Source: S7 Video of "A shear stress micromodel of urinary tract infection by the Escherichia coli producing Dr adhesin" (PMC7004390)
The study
The authors pass E. coli carrying Dr fimbriae (surface adhesive fibres) through a parallel plate flow chamber, over human bladder T24 cells or a collagen coating, and test how flow affects bacterial adherence.

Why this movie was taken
It belongs to the tests on human type IV collagen, a basement membrane protein. The dish was coated with 0.2 µg/ml collagen, the lowest of three concentrations; there are no host cells. The bacteria are a laboratory strain (AAEC191, no type 1 pili) with plasmids for Dr fimbriae and GFP (green). Exposure was set so that surface-bound bacteria show as spots and floating ones blur; it was shortened at faster flow. Single panel. Bacteria are first loaded at 0.01 pN/µm², then flow is raised in steps (0.58, 1.15, 2.31, 4.62, 9.23 pN/µm², 192 s each, 16 min in total). Printed labels give the stage and shear stress; the last usable frame is labelled 0.58, so it is unsure whether all later steps are visible. Played 30 times faster than real time; no clock. Scale bar 50 µm.

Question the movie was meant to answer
What happens to bacteria on a sparse collagen coating when the shear stress over them is changed?

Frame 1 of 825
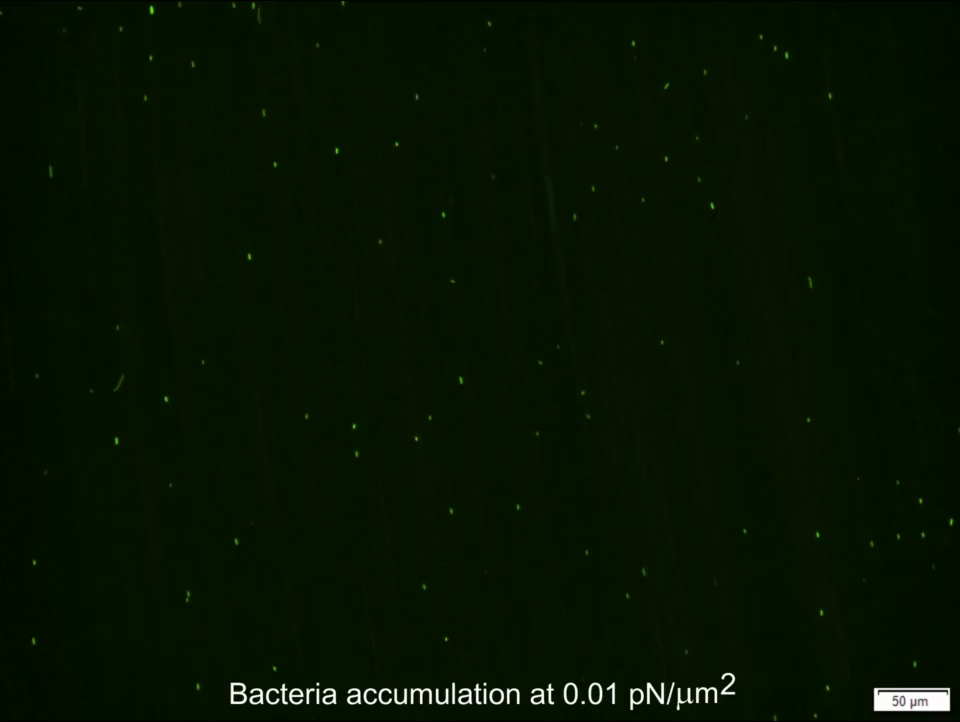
Each bacterium here is a GFP-filled E. coli rod carrying Dr fimbriae, long polymers of the DraE adhesin subunit that reach out from the outer membrane. On bladder epithelium, Dr fimbriae are known to bind CD55 (decay-accelerating factor). With no host cells in this chamber, the intended partner is type IV collagen, the basement membrane protein bacteria could meet where epithelium is damaged. The strain lacks type 1 pili, so their FimH adhesin cannot account for attachment.

Flow carries cells to the surface and also drags on those that bind. The experiment asks whether a few fimbria–collagen bonds on a sparse coating will hold, slip or strengthen as that drag rises.

The system is now in loading at 0.01 pN/µm², where I estimate the drag on one cell at only about 0.1 pN, so even weak contacts could hold it. Several dozen bacteria already lie at or near the surface as compact spots, mostly single and widely spaced, fitting independent landings rather than microcolony growth. Fainter parallel streaks are probably bacteria carried past during the exposure. A single frame cannot separate firmly bound cells from slowly rolling ones, or show that collagen, rather than bare dish, holds them.

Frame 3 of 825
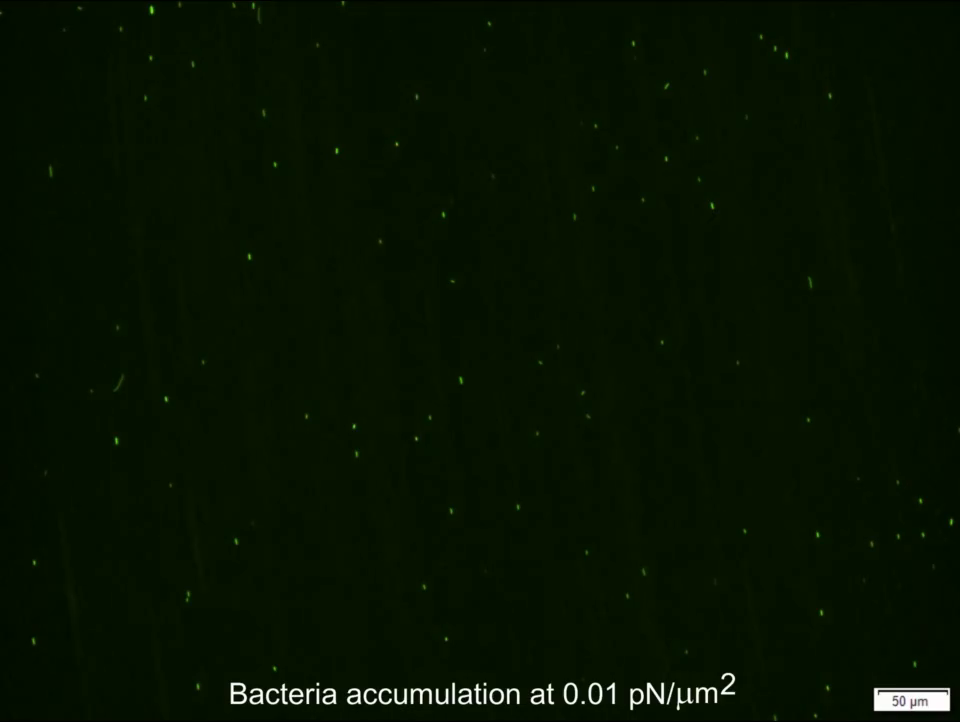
The bacteria at the surface are being held there rather than drifting just above it. Every compact cell I can follow, including the longer, bent one, keeps its place and orientation, while the faint streaks reappear along different paths, as expected if different bacteria are passing in the flow.

If the movie spans about 16 minutes, this interval is roughly 2 seconds. I estimate that at 0.01 pN/µm² an unbound cell 1 µm above the surface would travel about 20 µm in that time, a shift that would be obvious here. So the cells are tethered at least briefly, which argues against the fast rolling the first note left open, though slow creep of less than about a micrometre remains possible. Dr fimbriae probably supply the tethers, but nonspecific sticking to bare dish would look the same. I see no clear new landing or release; so short an interval says little about either rate.

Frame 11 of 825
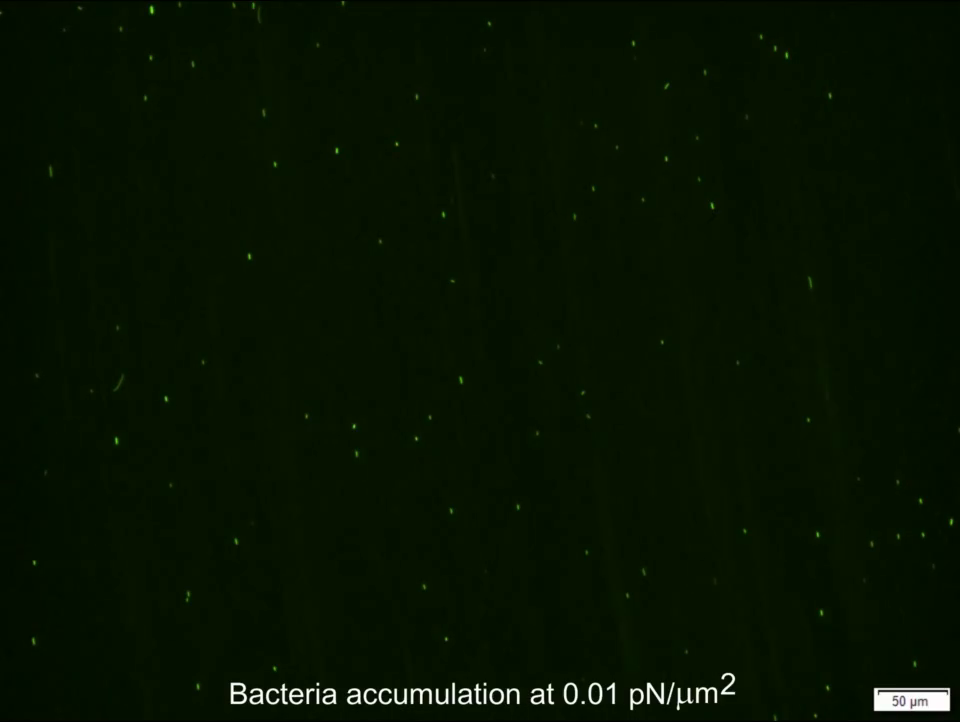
The attached bacteria stay anchored over what is probably another 8–10 seconds of loading, with no clear landing, release or sliding among the cells I can follow. Keeping place to within about a micrometre limits any creep to roughly 0.1 µm/s, much tighter than the earlier limit. Each cell's attachment therefore outlasts this interval under weak drag, whether through one long-lived bond or several bonds that break and re-form. The movie cannot tell these apart.

Bacteria still pass overhead as new faint streaks, some about 60 µm long. If each exposure lasts no more than about a second, I estimate those cells are at least 6 µm above the surface, probably beyond the reach of their fimbriae. Arrival at the surface may therefore limit loading as much as sparse collagen does. The label says "accumulation", but too little time has passed to measure it.

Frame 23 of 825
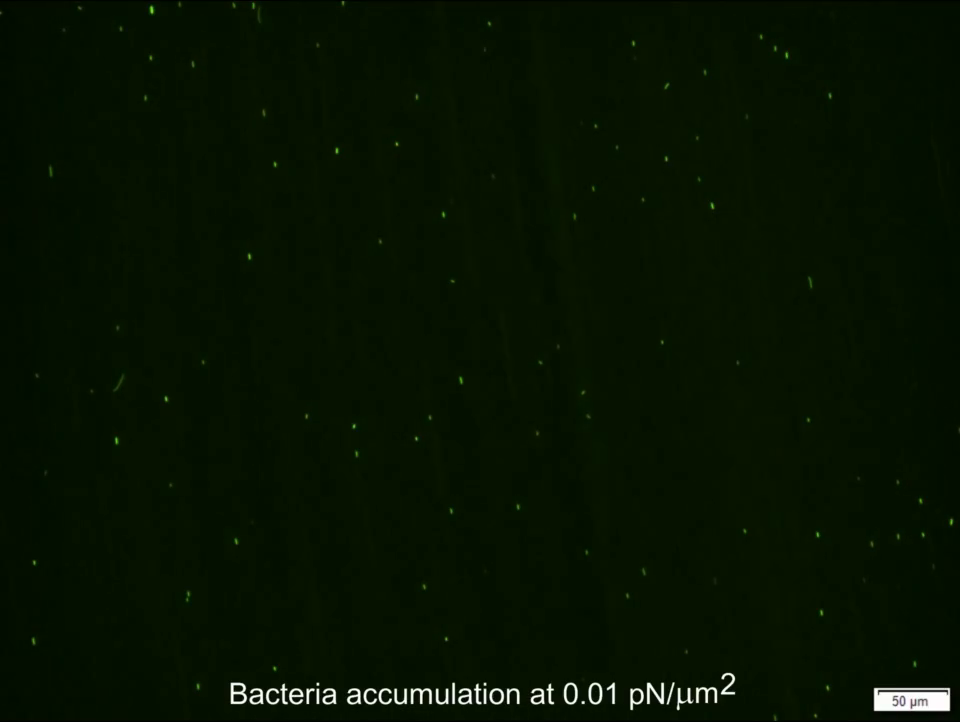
The bacteria remain anchored through probably another 14 seconds of loading, with no clear landing or release among roughly 70 cells. Over the movie so far, zero releases in that population would put mean attachment time at several minutes or longer, if all cells behave alike.

Orientation now gives a clue to how they are held. The longer, bent cell and a few short rods lie obliquely or crosswise to the passing streaks, yet do not swing downstream. I estimate that even this weak drag could turn a freely pivoting rod within seconds, so these cells are probably held at several points along the body. That makes a single-bond tether less likely for them, but does not identify fimbriae or collagen as the contact.

Bacteria still stream past without an evident capture. With landings this rare, most attached cells probably arrived during loading before the movie began.

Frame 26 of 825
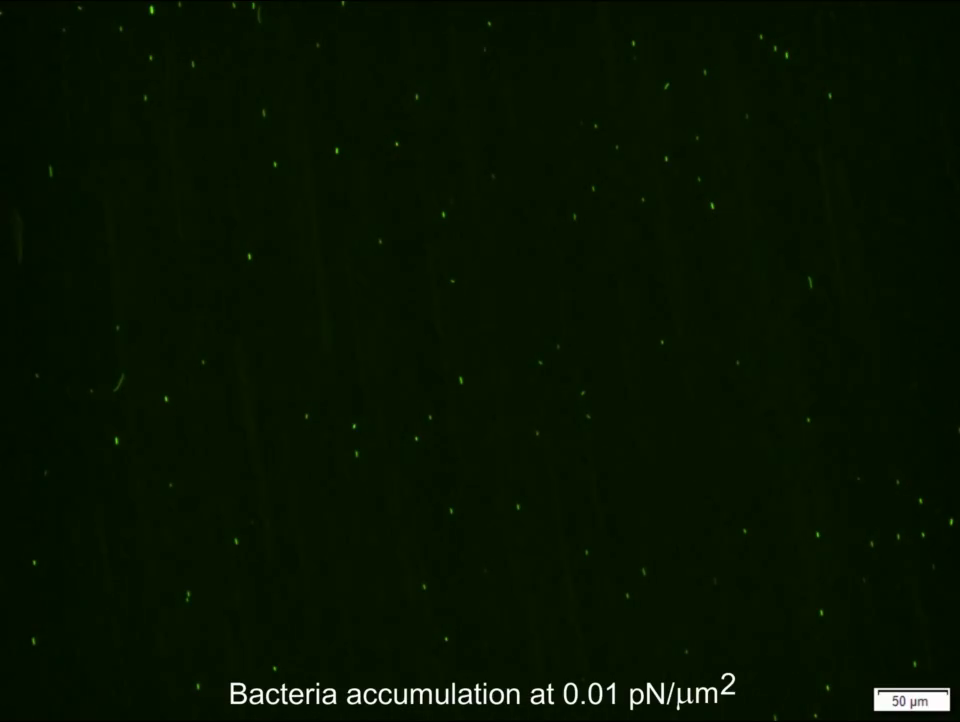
The anchored bacteria did not visibly change over probably another 3–4 seconds of loading: the cells I can follow, including the longer bent one, keep their places and orientations, with no clear landing, release or sliding.

The passing cells are different ones, and their streaks range from about 35 to over 100 µm. In shear flow, cells farther from the wall travel faster, so, with the same limit on exposure, I estimate they pass at least about 4 to more than 10 µm above the surface. They were probably too high to test the collagen.

One caution applies to the earlier lifetime estimate. Cells already attached when the movie began are biased toward durable binders, because weak contacts may have let go beforehand. The stability seen here therefore describes this retained population, not the typical outcome of a first touch.

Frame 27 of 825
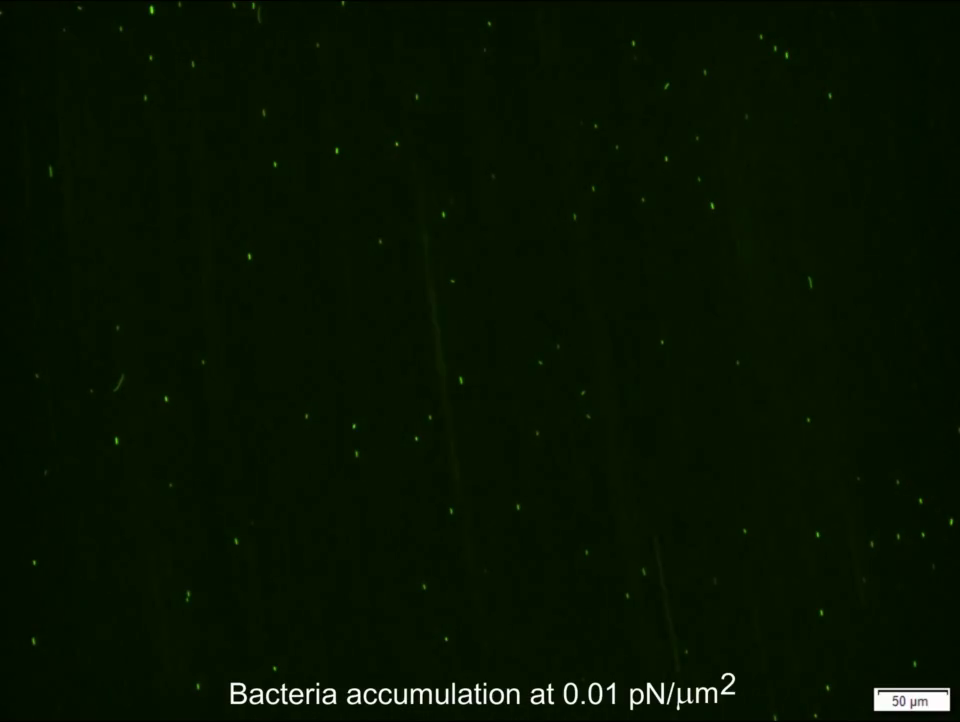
The attached bacteria stay locked in place over probably another second: no cell I can follow, including the bent one, lands, lets go or turns.

The passing cells add a clue to why landings are rare. One leaves a broad, diffuse streak at least about 170 µm long, and another a thinner, sharper streak of about 85 µm. This pairing fits shear flow seen with the focus at the surface, since a higher cell is both faster and more blurred. With the exposure limit used before, I estimate they pass at least about 17 and 8 µm up.

The higher cell would cross the whole field in about three seconds. In that time, diffusion would probably shift a non-swimming cell by only 1–2 µm, and E. coli sinks even less. Such a cell could hardly reach the collagen within view, so captures here probably depend on the few bacteria already travelling near the surface. This supports the earlier suggestion that arrival helps limit loading, though it leaves the chance of sticking on contact unmeasured.

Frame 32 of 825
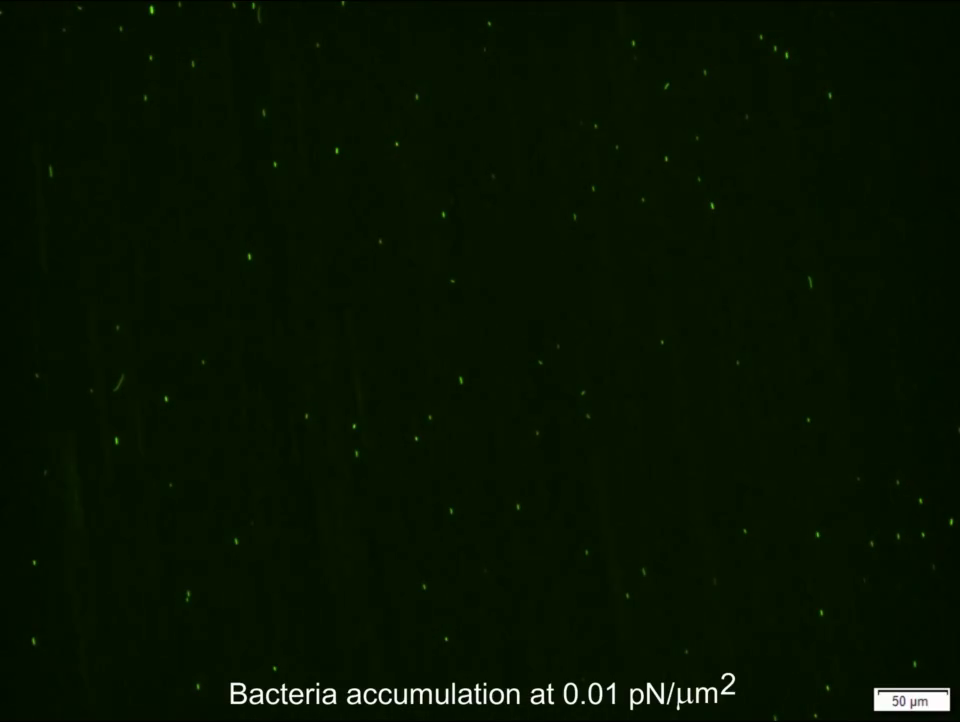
The attached bacteria did not visibly change over probably another 6 seconds of loading: the bent cell, the obliquely held rods and a closely spaced pair all keep their places and angles, while different cells pass as faint streaks without an evident capture.

With still no clear release among roughly 70 cells, I estimate the mean attachment time of this retained population at about ten minutes or more, if cells behave alike and release independently. That extends the earlier estimate, but describes holding only at very weak drag. The first step, to 0.58 pN/µm², would raise the drag nearly sixtyfold, to several piconewtons per cell by my estimate. Only that change can show whether these contacts have strength to spare. This quiet stretch gives the baseline for judging it.

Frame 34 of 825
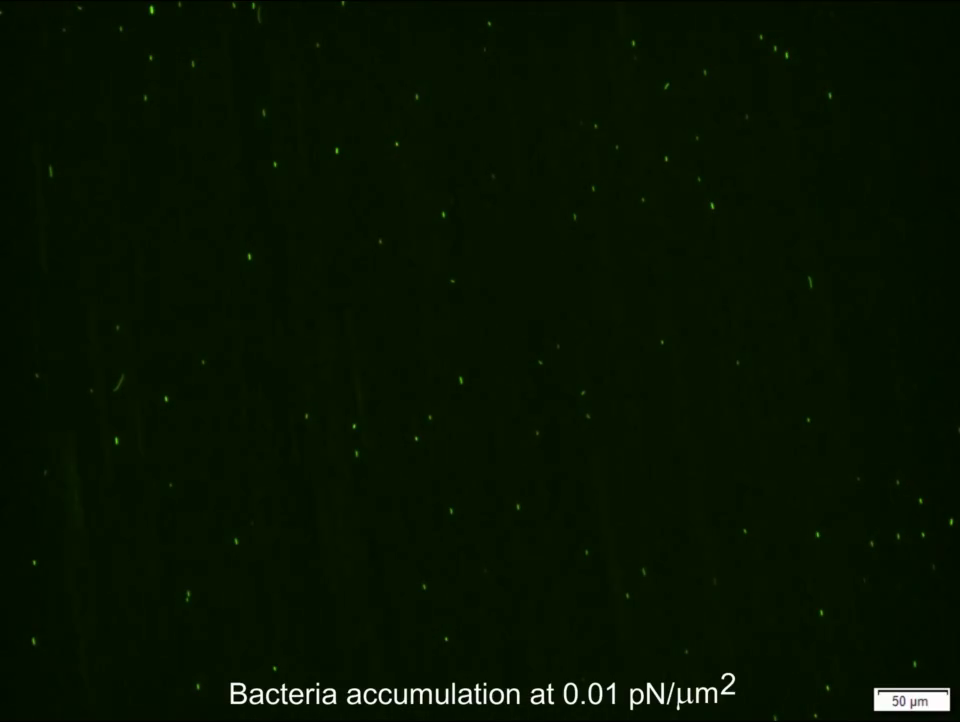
The attached bacteria keep their hold through probably another 2–3 seconds of weak drag. The bent cell, the close pair and the oblique rods keep their places and angles, with no clear landing, release or turn, while around this moment different bacteria streak past every two to three seconds. Flow is therefore still testing the anchored cells, although so short a time adds little to the attachment estimate.

This rate of renewal also loosens an earlier assumption. It shows only that one exposure lasts less than about 3 seconds, so the limit of about one second, which I used for streak heights, is not secure. With a two-second exposure, my minimum heights would halve: the 85 µm streak would need a cell only about 4 µm up, not 8. Such cells would probably still travel above the fimbriae's reach, but the case that arrival limits loading is weaker than I put it.

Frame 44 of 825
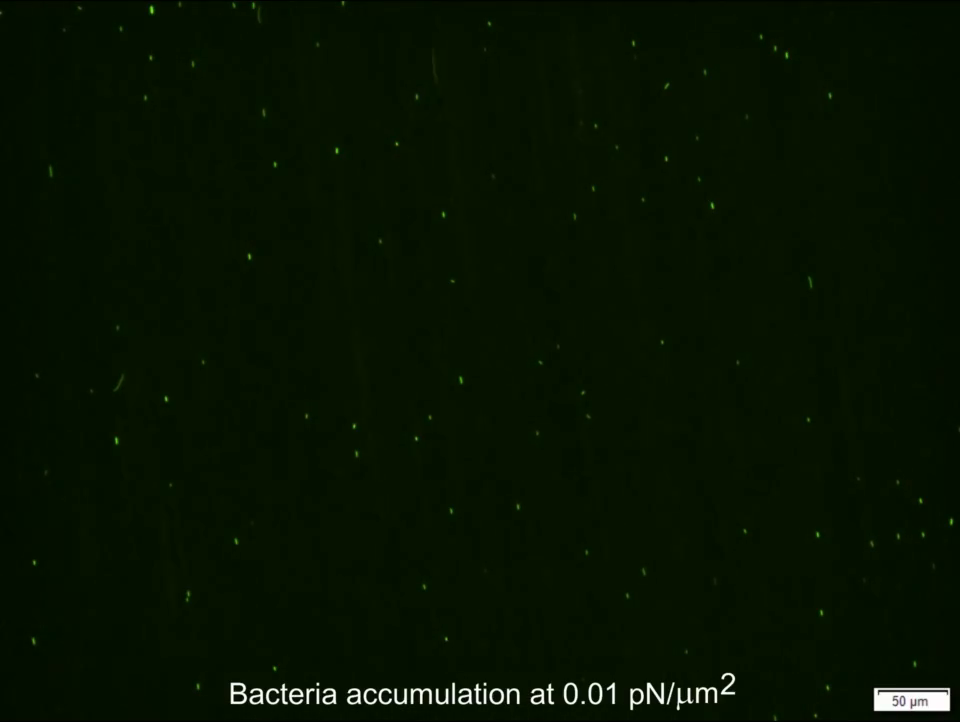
The attached bacteria keep their hold through probably another 11–12 seconds of loading. Different cells streak past in successive exposures, while the bent cell, the close pair and the other clearly visible cells keep their places and angles. With no clear release among them, I still estimate a mean attachment time above ten minutes for this retained population. The dimmest cells are too close to background to score, so the estimate should rest on the brighter ones.

The renewed streaks again fit an exposure of no more than about 3 seconds. One passing bacterium leaves a streak of about 200 µm, which would put it at least 6–7 µm above the surface by my estimate. Its path crosses an anchored rod without displacing it, consistent with passage overhead. Streaks under about 100 µm allow heights of only a few micrometres, so those cells need not all be far beyond fimbrial reach. No capture is evident.

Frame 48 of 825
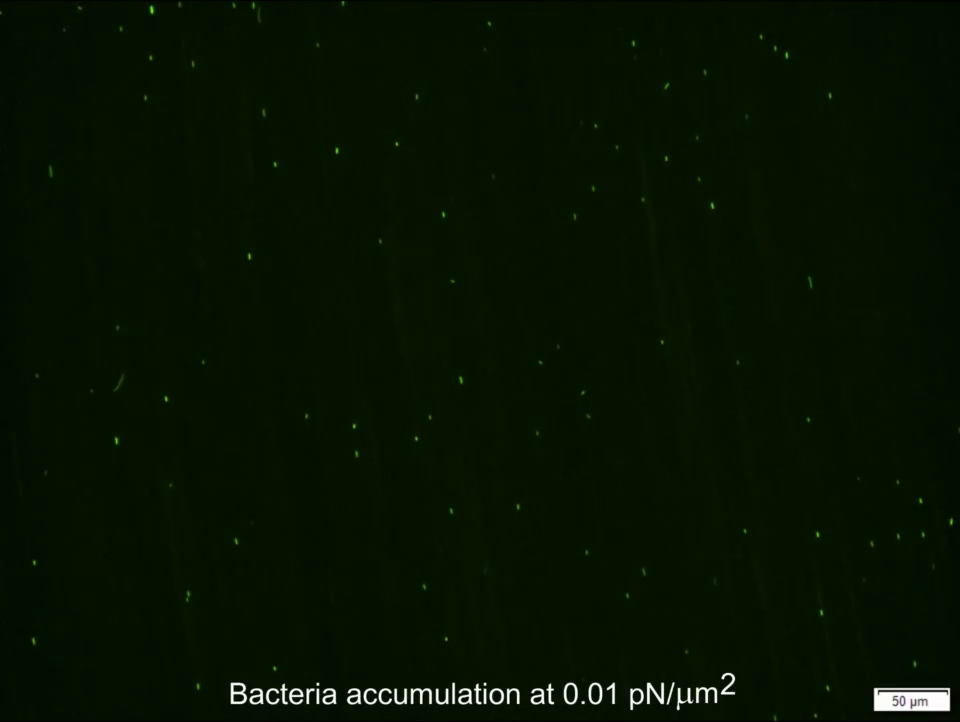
The attached bacteria keep their hold through probably another 5 seconds of weak drag. The bent cell, the close pair and the other clearly visible cells keep their places and angles, with no clear landing, release or sliding. Rods lying beneath the new streaks stay put as well, so the passing cells show no sign of striking or dislodging them.

Those passing bacteria bear on how cells reach the collagen. Several now leave long, faint, nearly straight streaks, one probably close to 300 µm, which puts that cell about 10 µm or more above the surface by the 3-second exposure limit. An E. coli swimming at a typical 20 µm/s could wander tens of micrometres sideways in that time. The lack of obvious bends suggests these cells are mostly carried by the flow, which supports the non-swimming assumption I made earlier. Slow swimming, or swimming toward the surface, would not show.

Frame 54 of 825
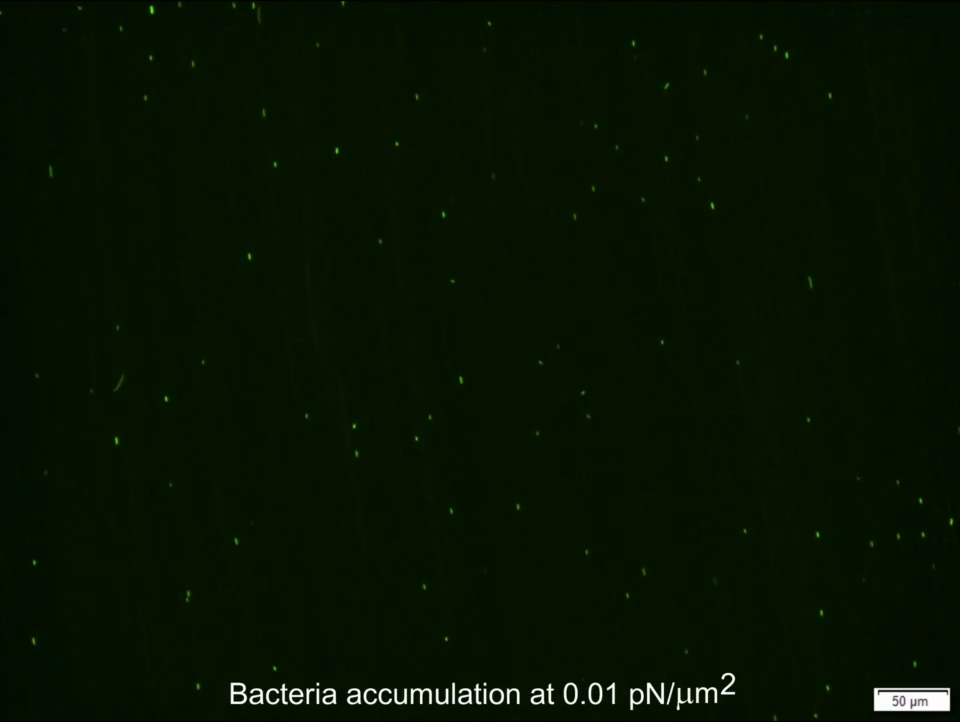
The attached bacteria hold through probably another 7 seconds of weak drag. The bent cell, the close pair and the other clearly visible cells keep their places and angles, with no clear landing, release or sliding. Each anchorage still outlasts the interval, as expected if several contacts share a load this small.

The bacteria in suspension give a reason to soften the last note. Most new streaks are faint and nearly straight, as from cells carried by flow, but one passing cell seems to leave a slightly bowed path. It might have been swimming, though two overlapping streaks could look the same. Removing type 1 pili does not itself remove flagella, and nothing here shows that these cells are non-motile. Swimming would matter because it could bring cells down to the collagen faster than diffusion or sinking. That makes arrival a less certain bottleneck, although no capture is evident.

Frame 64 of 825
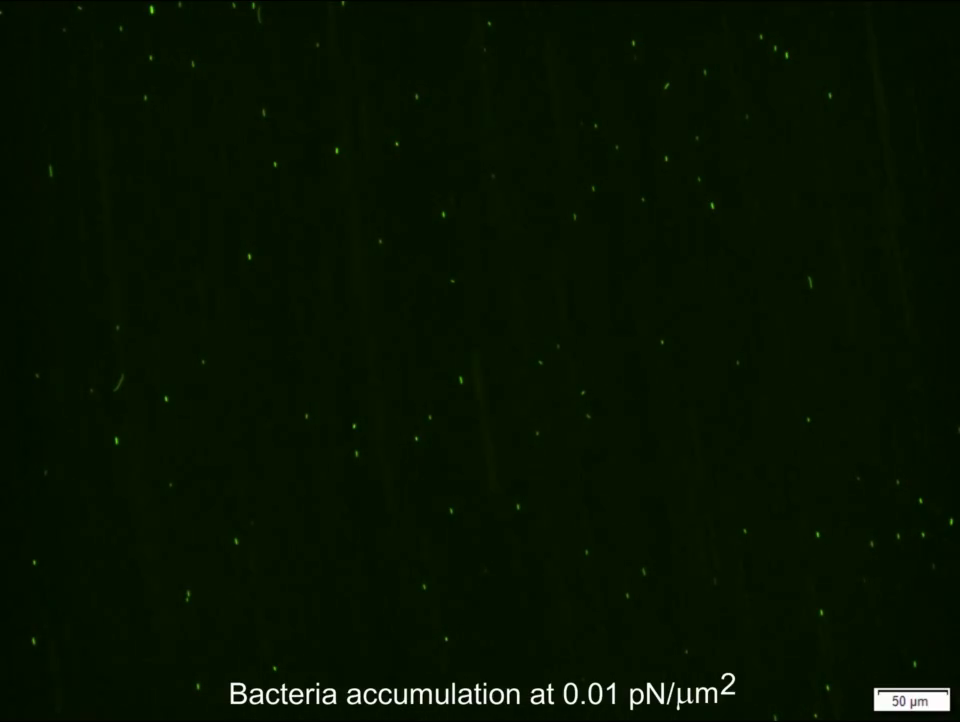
The attached bacteria keep their hold through probably another 11–12 seconds of weak drag. The bent cell, the close pair and the obliquely held rods keep their places and angles. A passing cell's broad streak begins beside one bright anchored rod, but that rod remains, so this is passage and not release.

With about 50 well-scored cells watched for over a minute without a clear loss, I now estimate a mean attachment time of at least about 20 minutes, if they behave alike. At this drag, that predicts fewer than about one in six letting go in a 192-second step. A clearly larger loss at 0.58 pN/µm² would therefore point to force weakening the contacts.

No clear landing either suggests fewer than about two or three per minute in this field, supporting mostly earlier attachment. The new streaks are nearly straight, so the bowed path is not repeated and swimming remains only a possibility.

